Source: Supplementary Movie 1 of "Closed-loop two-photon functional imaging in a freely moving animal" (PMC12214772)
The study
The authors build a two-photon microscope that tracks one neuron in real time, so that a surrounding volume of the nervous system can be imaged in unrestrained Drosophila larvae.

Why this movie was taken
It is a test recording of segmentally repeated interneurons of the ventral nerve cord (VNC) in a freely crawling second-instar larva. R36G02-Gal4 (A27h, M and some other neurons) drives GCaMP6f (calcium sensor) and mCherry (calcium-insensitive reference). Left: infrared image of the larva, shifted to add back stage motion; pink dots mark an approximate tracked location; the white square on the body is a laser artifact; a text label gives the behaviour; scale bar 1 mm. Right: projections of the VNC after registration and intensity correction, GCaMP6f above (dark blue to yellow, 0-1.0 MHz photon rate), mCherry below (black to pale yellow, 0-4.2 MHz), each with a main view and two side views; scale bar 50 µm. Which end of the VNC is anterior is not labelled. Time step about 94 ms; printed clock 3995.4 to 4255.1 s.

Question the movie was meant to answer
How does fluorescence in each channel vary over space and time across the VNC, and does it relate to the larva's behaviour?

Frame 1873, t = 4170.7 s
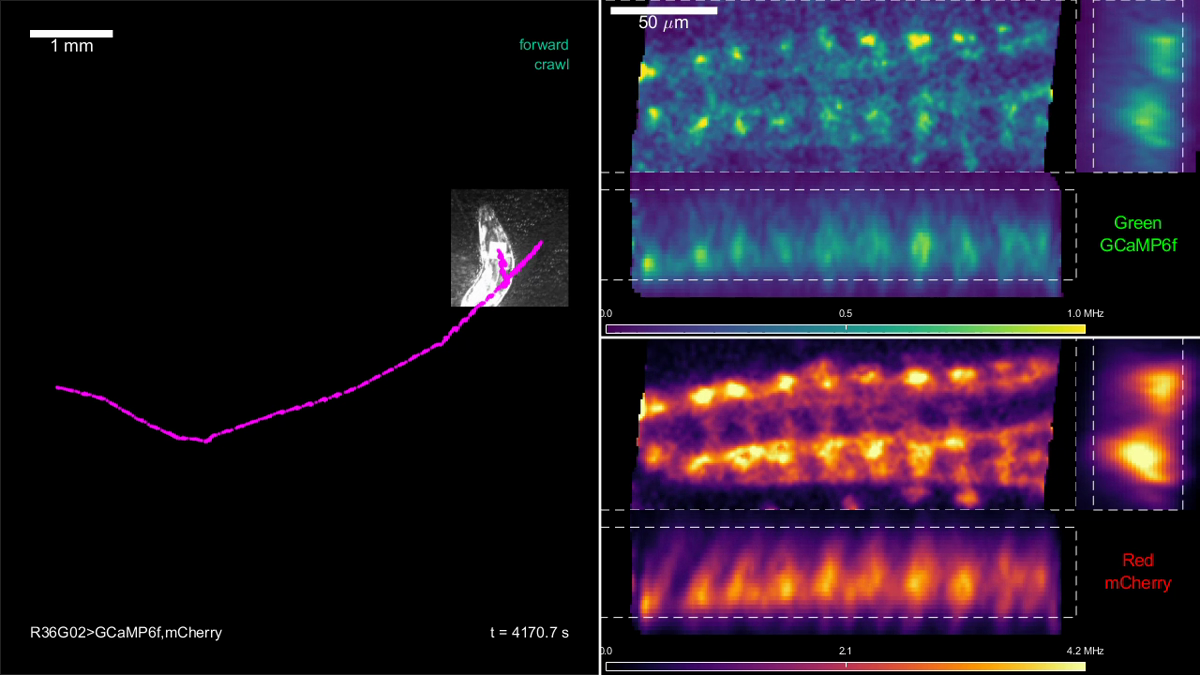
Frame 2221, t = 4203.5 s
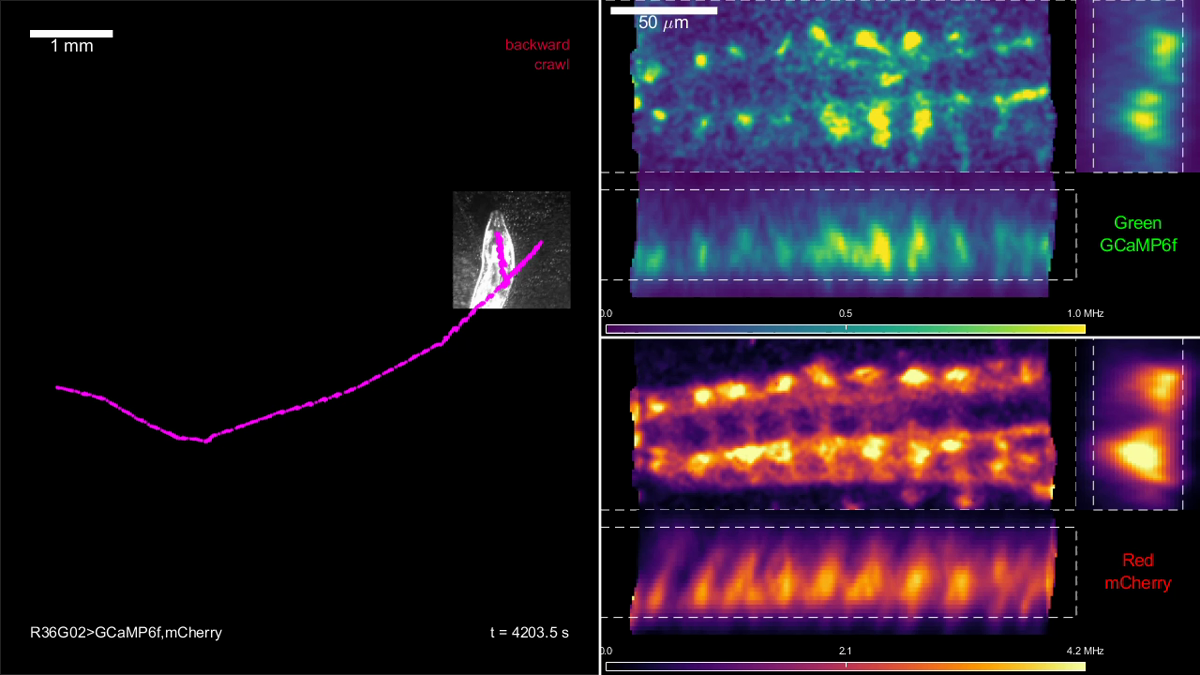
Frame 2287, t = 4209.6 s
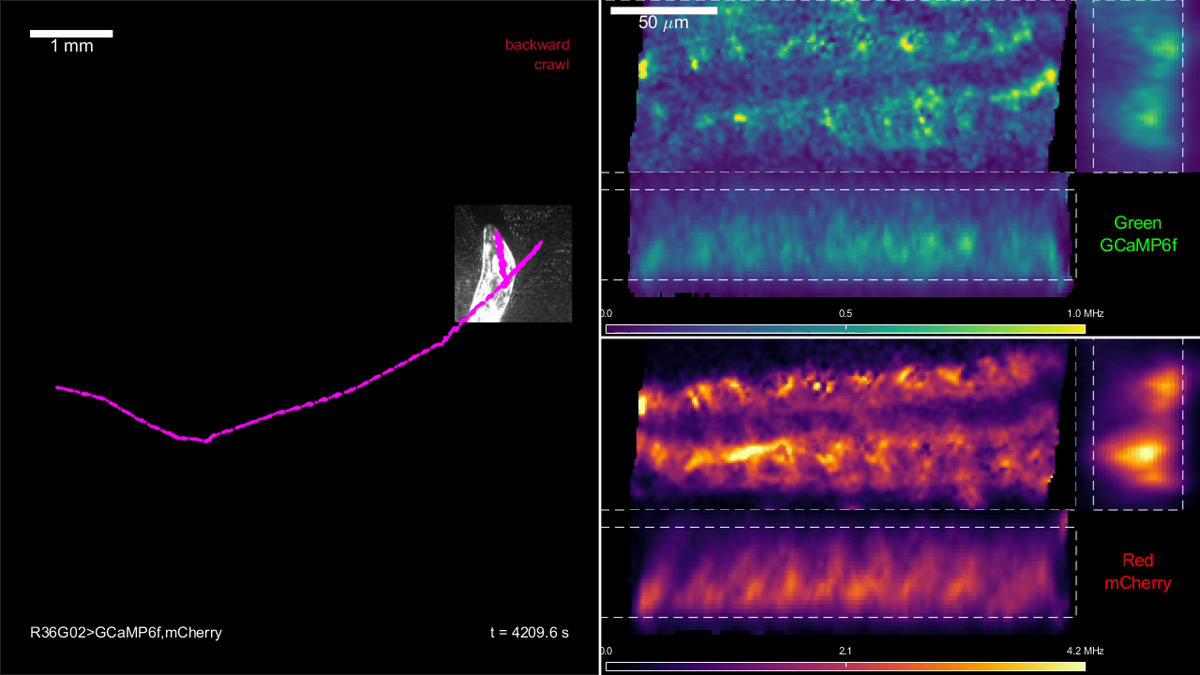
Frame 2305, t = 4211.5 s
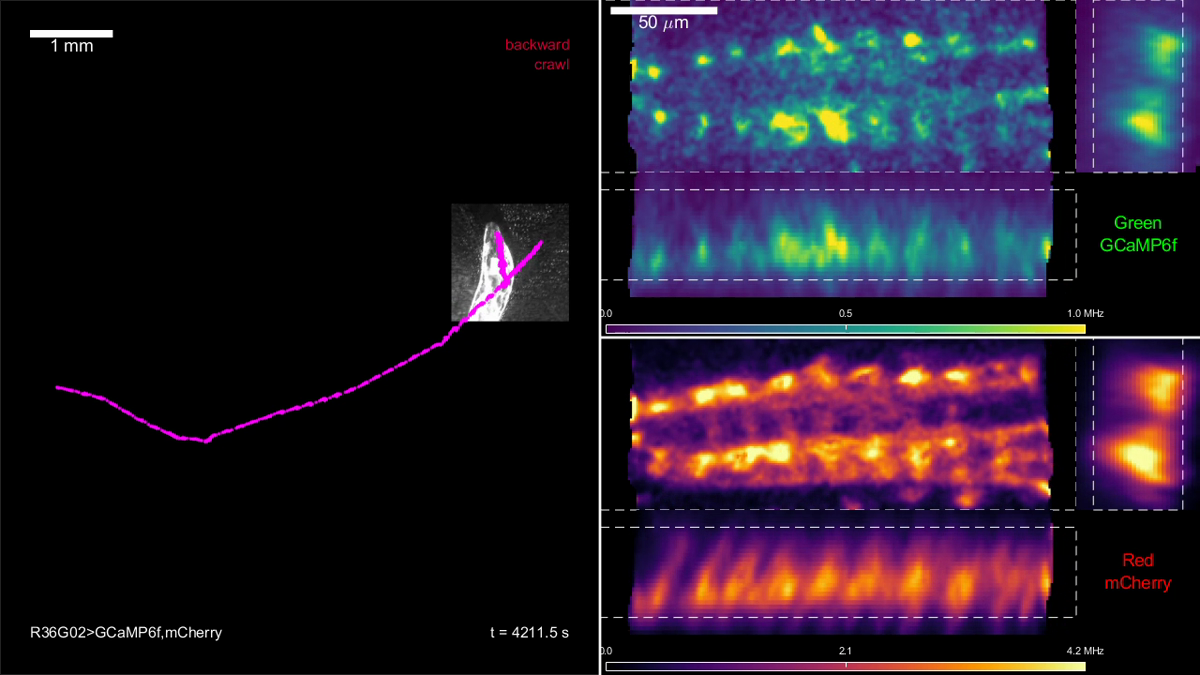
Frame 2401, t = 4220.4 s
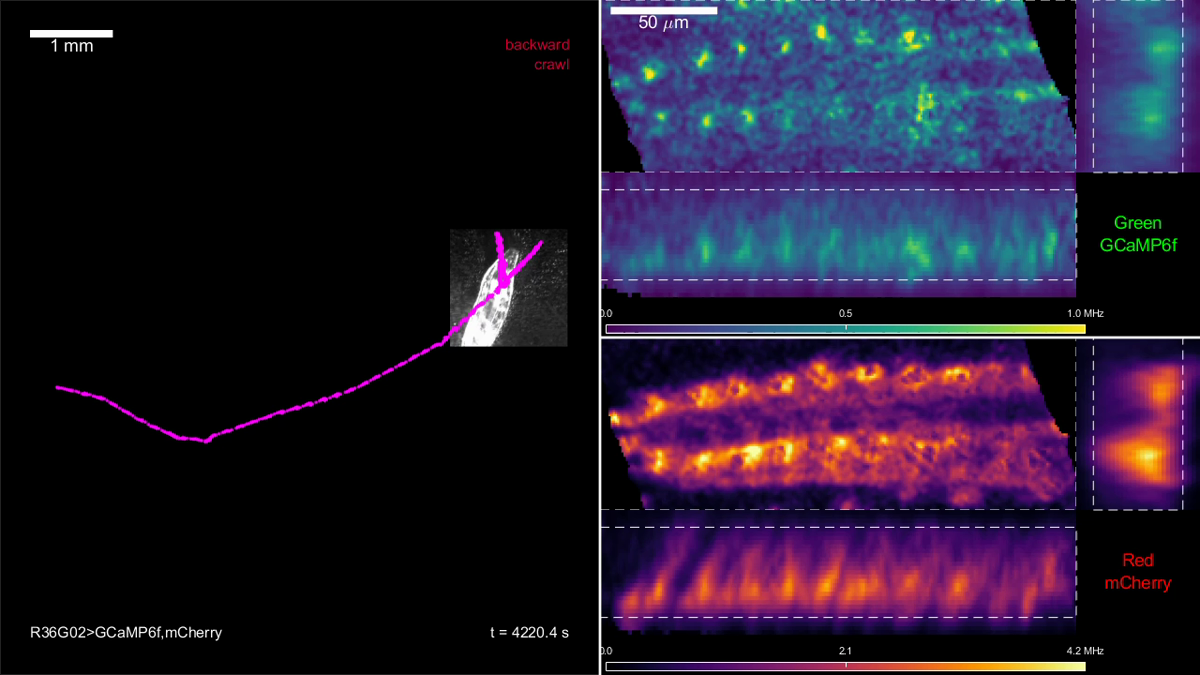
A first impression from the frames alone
A forward calcium wave dies at mid-cord and a backward wave enters from the other end after a short silent gap. Seen: rungs light at about 4186 s, the wave reaches mid-cord and fades by 4188.4 s without reaching the anterior, and backward crawl is scored from 4187.9 s. Calcium first rises anteriorly at about 4189.3 s and runs tailward. The cord at 4188.5 s is dim while mCherry clusters stay bright. Inference: the reversal command may cancel a wave in flight and impose a gap before the opposite pattern, so the two programs would be switched in sequence and not collide or reflect. Known: descending backward-command neurons can promote backing and suppress forward activity. It is a single clear case, and the gap could also be the time a new wave needs to build up.

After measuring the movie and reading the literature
A crawling wave stops halfway before backing
In one freely crawling fly larva, 1 of 49 tail-to-head waves of nerve-cord activity vanished mid-cord, at the moment the animal began to back up, and the first head-to-tail wave of backward crawling started within about a second; what stopped it is not known.

The key limit comes first: this is one event in one larva. Of two onsets of backing in the movie, one shows a forward wave cut short and one does not, and no other opened movie can test it.

When a larva crawls forward, premotor activity runs from tail to head along the nerve cord; backing uses the opposite wave. The first reader saw one forward wave die halfway as the animal reversed. That observation holds. Of 49 forward waves that reached the third rung, only this one failed to reach the fifth and sixth. It began near 4186.4 s, crossed four rungs at 2.4-3.0 times baseline and 49 um/s, then left the next three at 1.36, 1.05 and 0.97, where seven complete waves reached 1.9-2.9. All strips stop together. The reference channel and registration were stable, and the uncorrected recording agrees.

The "silent gap" is weaker: one or two samples, 0.5-1 s, with lateral signal still decaying. The anterior rise comes close to when the lost front was due, so continuation in unlabelled cells is not excluded.

Did the switch cancel the wave? Seen: the head tip moved back about 50 um within a sample of the failure, and backing was scored then. Untested: the cause. A known pathway, MDN to Pair1 to A27h, could do it, but nothing here records it. Against: before the other backing the last wave completed and 5-6 s passed, so cancellation is not required and the gap is not fixed. A larger head retraction at 4183-4184 s led to no backing. Small posterior starts also fail without backing straight after, so a failed wave might permit backing instead. These starts die at the first rung, which leans toward interruption, about 0.55.

The paper plots the event in Fig. 2b,c. The Results text read does not mention it, and last strides are excluded from averages. The nearest paper opened reports mutually exclusive waves and abortive posterior bursts at transitions in isolated cords; mid-wave arrest has been induced in larvae. What is left as new is a single spontaneous mid-cord arrest at a natural reversal in a freely moving animal. The deciding data are many reversals in several R36G02 larvae, with phase at arrest and MDN or Pair1 recorded together.

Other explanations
1. Spontaneous wave failure that permits backing (reverse causation), about 0.3. For: posterior-only starts at 4161.2 and 4182.8 s (rung 1 at 1.59 and 1.76, later rungs about 0.9-1.3) fail without backing straight after; abortive posterior bursts occur in isolated cords, about a third at programme transitions. Against: those die at the first rung; of 49 waves reaching rung 3, only this one failed.

2. Head or body contact, or sensory feedback, stops the wave and triggers backing; an alternative cause within either of the above. For: head tip moves back at 4187.5-4187.9 s. Against: a larger retraction at 4183-4184 s was not followed by backing. Not excluded.

3. Reflection or silent continuation in unlabelled cells, about 0.1. For: the anterior rise (4188.9-4189.4 s) is close to when the front was due at rung 7 (about 4188.5-4189.4 s). Against: no labelled strip carries a front between x=268 and 352. Not excluded.

4. Registration, focus or intensity failure, under 0.03. Against: stable red and correlation, and the raw movie agrees.

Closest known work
Nearest: PMC12088524 (opened). Same: in isolated CNS, forward and backward waves are predominantly mutually exclusive, and posterior bursts that fail to propagate sometimes fall at programme transitions. Differs: isolated CNS; bursts confined to the end, not a wave dying at mid-cord, no behaviour.

PMC6097840 (opened by keyword). Same: Pair1 stimulation while A27h rises in a forward wave lowers A27h calcium; MDN activation switches to backing immediately. Differs: optogenetic; a natural reversal and site of arrest not in the passages read.

PMC4829418 (opened by keyword). Same: local GDL activation at the wave front arrests it. Differs: induced, muscle readout.

PMC4637366 (opened by keyword; only references matched). PMC10303936 (not opened, abstract opening only).

What is left as new: one spontaneous mid-cord arrest at a natural reversal in a freely moving larva. Ten searches' worth of the literature was not exhausted, so this is not proof of absence.

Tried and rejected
The rolling-baseline wave extent in a check was contaminated by neighbouring waves; a check replaces it for the count. Per-bout peak counts agree for this bout (1,1,1,1,0,0,0) but vary by 1-2 in others, from bout padding and the prominence cut, so only the wave-by-wave count is used. Stage-offset tracking was too coarse to order movement and calcium. White-square detection failed in a check, so the head tip is relative to the inset, which follows the tracked neuron. The label reader failed on Movie 6 (larva crosses the label area), and the Movie 4 and 6 kymographs used an untuned strip; neither is used.

